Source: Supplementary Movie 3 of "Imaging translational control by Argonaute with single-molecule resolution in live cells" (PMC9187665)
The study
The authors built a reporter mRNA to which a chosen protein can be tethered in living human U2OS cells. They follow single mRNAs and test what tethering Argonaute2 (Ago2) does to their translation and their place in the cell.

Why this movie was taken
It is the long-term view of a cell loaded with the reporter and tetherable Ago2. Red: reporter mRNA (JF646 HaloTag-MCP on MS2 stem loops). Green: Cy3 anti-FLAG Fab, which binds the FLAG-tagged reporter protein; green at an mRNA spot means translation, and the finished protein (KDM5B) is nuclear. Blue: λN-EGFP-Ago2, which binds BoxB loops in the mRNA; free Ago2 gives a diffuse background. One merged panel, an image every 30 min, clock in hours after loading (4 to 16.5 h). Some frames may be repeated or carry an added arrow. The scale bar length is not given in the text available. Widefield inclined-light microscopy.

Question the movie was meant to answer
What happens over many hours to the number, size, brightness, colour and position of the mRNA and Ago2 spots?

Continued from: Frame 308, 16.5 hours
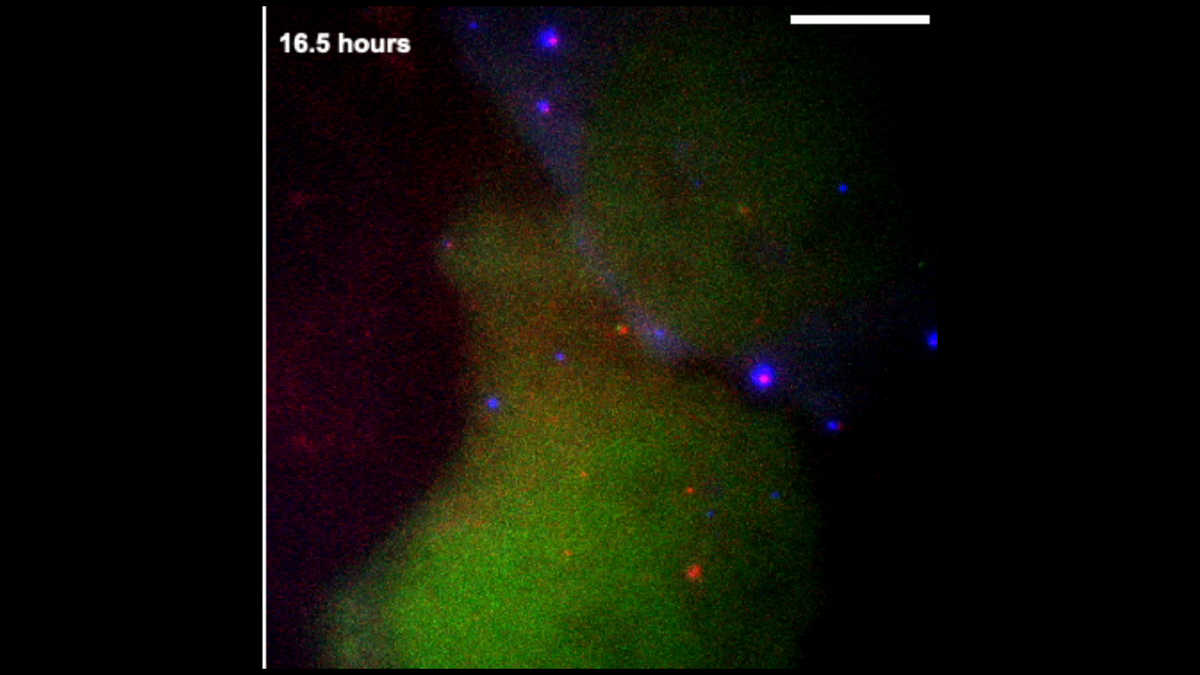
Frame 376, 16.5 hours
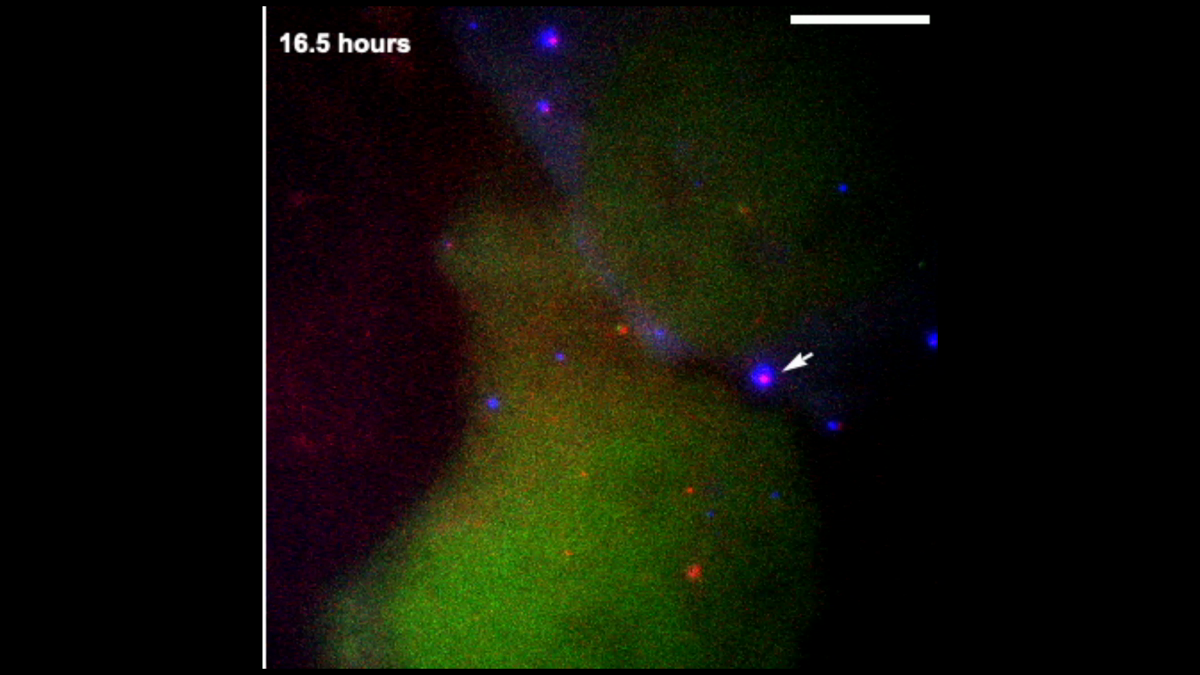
The cell does not change here: the clock stays at 16.5 h and every Ago2 and mRNA spot is identical, so this is the same image with an arrow added to the fused body beside the neighbour. No time passes, so its stability between these views is not further evidence of persistence.

The marked body is the probable product of the merger near 9.5-10 h. It still holds compact mRNA within a large Ago2 envelope and has no convincing Fab, consistent with mRNA stored in a repressed state rather than promptly destroyed. Its bright mRNA spot may contain several molecules, but one merged image cannot count them, and exchange with new transcripts would look the same. Known P-bodies grow by similar coalescence, so this is probably a P-body-like assembly. Without a P-body marker or an untethered control in this movie, neither that identity nor Ago2 tethering as the cause is proven.

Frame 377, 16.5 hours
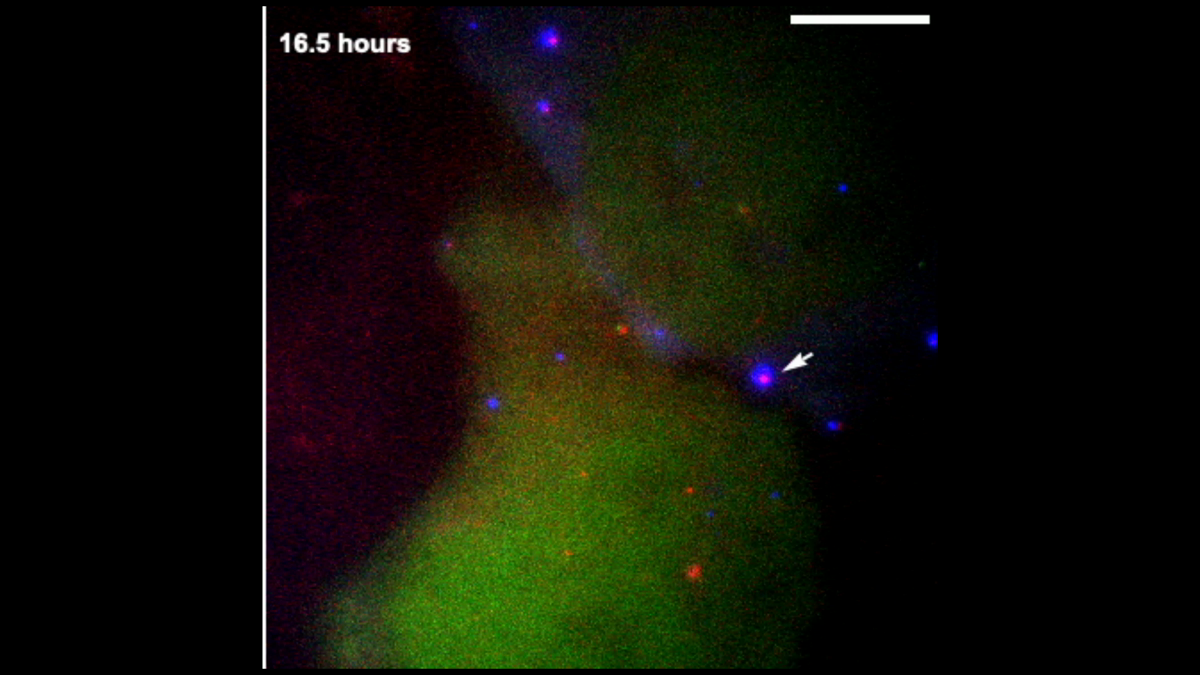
The cell shows no further change: this is the same 16.5 h image held again, arrow included, so it adds no evidence that the fused body or any other complex persists.

The still view does allow a comparison. In the Ago2-rich cell, the clear cytoplasmic mRNA spots sit in or against Ago2 bodies. In the Ago2-poor neighbour, several mRNA spots, including one large body, have no obvious Ago2. This fits tethered Ago2 driving the clustering, but the cells may also differ in reporter load, and the large body could be nuclear. The neighbour is not free of Ago2, since a few small foci overlie it and one at its far margin touches mRNA.

At the shared border, Fab adjoins an mRNA with an offset in the same direction as Ago2's in the complexes but about twice as large. Channel misalignment explains only part of it; movement between exposures could supply the rest, as perhaps for the similarly offset translating mRNA at 4 h, so translation there remains plausible. The Fab signals seen apart from mRNA at 9.5 and 10.5 h lay several times farther away, so they still do not indicate translation.

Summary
In this U2OS cell, reporter mRNA is exported and translated, and λN docks Ago2 on it without a microRNA. Ago2 is known to recruit partners that repress translation and promote decay. At 4 h, about twenty small mRNA spots were scattered; a few carried nascent-chain Fab and few carried Ago2. Fab was last bright on an mRNA of this cell at 5 h. By 5.5 h many Ago2 foci had formed, mostly without mRNA. By 7.5-8 h most cytoplasmic mRNA spots carried Ago2, without convincing Fab. An arrowed mRNA that gained Ago2 from about 6.5 h met the largest Ago2 focus at 9.5 h, and the pair rounded into one body by 10 h, keeping compact mRNA through 16.5 h. Another Ago2 body probably coalesced by 11.5 h, and a new mRNA docked from 14.5 h. Apparent fusions at 14 and 16.5 h are doubtful, because each remaining body held much less Ago2 than the pair. Nuclear Fab faded about fivefold from its peak, but nuclear MCP faded equally and the neighbour's far less, so this does not report KDM5B supply. The cell ended with a few large Ago2 bodies, most holding mRNA, resembling P-bodies.

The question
The movie answers this partly. Scattered mRNA spots become fewer (4, 8, 11, 13.5 h), and the surviving cytoplasmic ones become Ago2-bound and mostly without convincing Fab. Ago2 goes from diffuse to many small foci (8 h), then to fewer, larger bodies (11-16.5 h), mainly beside the nucleus and at the cell margin. Fusion is best shown at 9.5-10 h: the product kept the partners' combined size, its mRNA became about 1.4 to 1.7 times brighter as a nearby faint mRNA vanished, and it carries the arrow at 16.5 h. Decay, reduced transcription, clustering and focus cannot be separated as causes of mRNA loss, and mRNA per body cannot be counted. Thirty-minute gaps, cell movement and no untethered control leave fusion rates and Ago2's causal role open.

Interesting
1. Contact did not guarantee fusion: Ago2 bodies touched and separated at 13-13.5 h and lay close for hours, and a second mRNA beside a complex at 11.5 h was not retained at 12 h. Surface differences or ageing might resist coalescence. I am moderately sure; imaging every few seconds in 3D, with photobleaching recovery, would test it.

2. mRNA stayed compact inside a broader Ago2 envelope (11-16.5 h), which could mean an mRNA core or tightly packed mRNAs. The pattern is clear, but its meaning is not, because blur and signal saturation could mimic it. Super-resolution imaging, single-molecule FISH and P-body markers would help.

3. A dim, Fab-poor patch with diffuse Ago2 signal sits in or at the nucleus, with mRNA beside it at 8, 11 and 13.5 h. The neighbour has a similar patch beside a large mRNA body at 11 h, but they are apart by 13.5 h. It could be a nucleolus near a transcription site, or a cytoplasmic invagination. My confidence is low; nucleolar and lamin markers with intron or DNA FISH would distinguish these.

